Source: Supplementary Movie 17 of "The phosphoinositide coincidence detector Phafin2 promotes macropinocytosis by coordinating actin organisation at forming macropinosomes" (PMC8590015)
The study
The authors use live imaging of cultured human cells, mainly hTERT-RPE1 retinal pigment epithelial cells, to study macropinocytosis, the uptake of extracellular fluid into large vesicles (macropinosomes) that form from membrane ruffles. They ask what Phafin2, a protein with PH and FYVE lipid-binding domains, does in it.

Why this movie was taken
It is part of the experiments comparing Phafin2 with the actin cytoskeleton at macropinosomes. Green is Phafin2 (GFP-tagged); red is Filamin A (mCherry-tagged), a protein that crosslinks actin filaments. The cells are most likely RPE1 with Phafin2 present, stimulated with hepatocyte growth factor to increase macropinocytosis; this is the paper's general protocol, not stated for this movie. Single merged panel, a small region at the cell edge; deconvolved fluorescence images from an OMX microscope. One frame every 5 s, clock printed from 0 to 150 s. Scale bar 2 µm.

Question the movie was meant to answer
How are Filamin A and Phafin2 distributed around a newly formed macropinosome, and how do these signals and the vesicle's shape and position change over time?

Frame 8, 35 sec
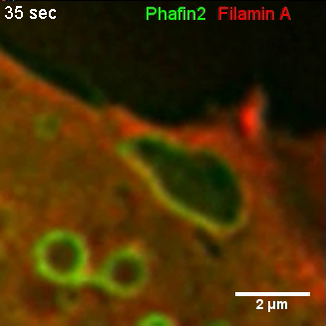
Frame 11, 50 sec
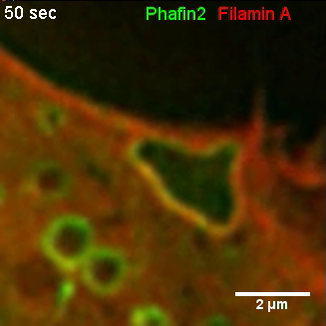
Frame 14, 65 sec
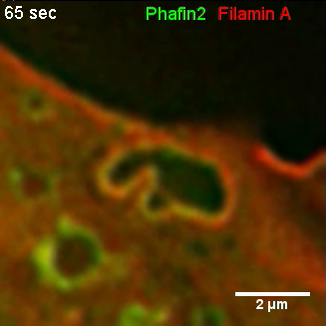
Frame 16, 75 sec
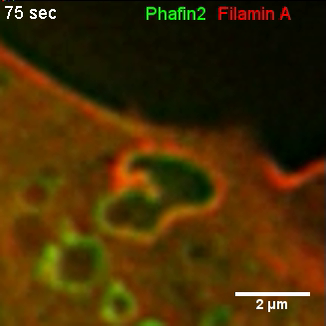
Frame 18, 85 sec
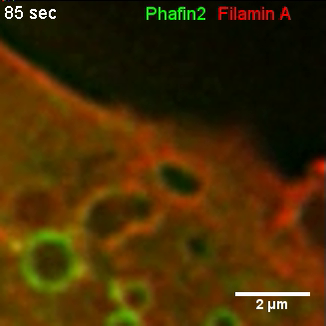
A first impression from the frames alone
Macropinosome advances by alternating bleb-like lobes around a Filamin A-marked notch. Seen: a smooth triangular profile at 50 s has a curled lobe behind a notch at 55 s. A second bud opens on the flank of the same notch at 65 s and swells by 75 s as the first collapses. A further process forms from 85 s. The leading membrane at 75 s carries Phafin2 with little Filamin A, while the notch and collapsing lobe are Filamin A-dense. Inference: pressure or actin contraction drives fluid through gaps in a crosslinked shell, so the vesicle crosses the cortex by changing shape rather than as a rigid sphere. A single plane could exaggerate the exchange between lobes.

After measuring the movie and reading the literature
Stalled first bud before a vesicle's escape
In one filmed cell, a freshly swallowed fluid vesicle pushes out a bud that gains the actin crosslinker Filamin A and collapses, while a second bud with less Filamin A opens beside it and moves inward; a similar order was seen in one further vesicle labelled for actin.

No movie here measures force, myosin II or volume, so why the vesicle changes shape is untested. What can be checked is the order of events.

A newly closed macropinosome lies under the cell edge in an actin and Filamin A shell. The first reader saw it advance by lobes around a Filamin-rich notch. The shapes are real: a curled lobe at 55 s, a second bud on the notch's flank at 65 s, and by 75 s a swollen second bud beside a collapsed, Filamin-bright first one. Lobe 1 holds about 1.0-1.15 µm² to 70 s, then falls to 0.5; lobe 2 grows from 0.5 to roughly 2-3 µm². Total area is steady (4.91-5.01 µm²) to 70 s; later totals are overestimates, so rotation through the plane is unlikely but not closed.

The walls diverge. At the lobe 1 tip Filamin A climbs from 1.64 to 2.56 times cytosol and Phafin2 finally falls; at the lobe 2 tip Filamin stays at 1.37-1.53. The first lobe therefore became Filamin-dense, it did not start so. There is one exchange, not an alternation. The early part of the rise lies within the scatter along the trace, and whole-wall averages do not show it.

In Movie 16 (Lifeact), 1 of 2 vesicles shows the same order: an early lobe gains actin and shortens, then a less coated bud appears elsewhere. Together that is 2 of 3 vesicles. Against a simple weakest-place account, the Movie 16 wall near the exit was actin-rich just before the bud, and no Filamin gap preceded lobe 2 in the main movie. A knockout vesicle drew out a tail and collapsed, but had no coat marker and is not a control.

The source paper already makes the main claim: vesicles are squeezed through gaps in Filamin A and actin coats. Fig. 6i appears to show this same vesicle at 60, 75 and 90 s, its arrow on lobe 2. Its plots are whole-vesicle, and the passages read do not mention the first lobe. Supplementary Fig. S5 was read by legend only. The order resembles surface blebs, where a cortex reforms and the bleb retracts. Eight literature searches found no such report for macropinosomes, which is weak evidence.

What is left is small: in 2 of 3 vesicles an early bud gained coat and shrank around the time that another, less coated bud took over. Whether coat gain causes the failure, or folding makes the brightness, needs fast volumes with a fluid dye and myosin II.

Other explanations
1. Shape turning or drifting through the plane, about 12%. For: one plane; total area is reliable only to 70 s, before the large exchange. Against: area 4.91-5.01 µm² over 55-70 s while lobe 2 appears, and continuous walls in both channels. 
2. Filamin rise is mainly membrane and coat piled up by folding, about 40% for the 75-80 s peak. For: largest step coincides with collapse; earlier steps overlap within SD. Against: Phafin2 on the same wall falls 2.07 to 1.61, although it may be leaving at the same time. 
3. Inward actin polymerisation rather than shell contraction, about 35%, compatible with the committed sequence. For: bright knot at 75 s. Against: notch Filamin falls 2.10 to 1.73 as lobe 2 opens; Filamin A does not mark polymerisation. 
4. Microtubule motors pull the inner bud, about 12%. For: inward travel, contact with an endosome. Against: broad rounded bud; no marker either way. 
5. Two touching vesicles, about 5%. Against: continuous open lumen at 55-75 s. 
6. Bleed-through or saturation, under 3%: neighbouring lobes change in opposite directions; no saturation. 
Rivals 2-4 concern cause and overlap with the committed sequence, so figures do not sum to 100%.

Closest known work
Nearest: PMC8590015 (source, opened): same event, squeezing and gap escape; left over is the stalled first lobe with rising Filamin. PMC4632591 (opened at passages): surface bleb expands 10-30 s, cortex reforms, bleb retracts over 1-2 min; same order, but plasma membrane. PMC8236918 CYRI-A (opened at passages): irregular cups and nascent macropinosomes, proposes loss of actin coat permits inward movement; no lobe exchange in passages read. PMC8355319 (opened at passages): light-sheet macropinosome formation; no lobe exchange in passages read. PMC5532237 (opened at passages): blebs favour concave regions in Dictyostelium; surface only. PMC4359923 (abstract only): actomyosin compresses coats on secretory vesicles. PMC8325962 (abstract only): later recycling tubules.

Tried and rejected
Lumen thresholding fragmented the vesicle. Watershed fails from 85 s and overstates totals at 75-80 s. Whole inner-wall averages showed no rise in Filamin (1.73 at 55 s to 1.60 at 75 s) and outer wall no change (1.67 to 1.64), so the effect appears only in hand-traced lobe tips. A pre-formed gap was sought in both channels' traces and not found; in Movie 16 the exit-side wall was actin-rich before the bud. Movie 16 cytosol reference changed place at frame 35, so only same-frame comparisons are safe there. Movie 2 tubules are a different shape without an actin marker; Movies 15 and 18 were viewed sparsely and not scored.

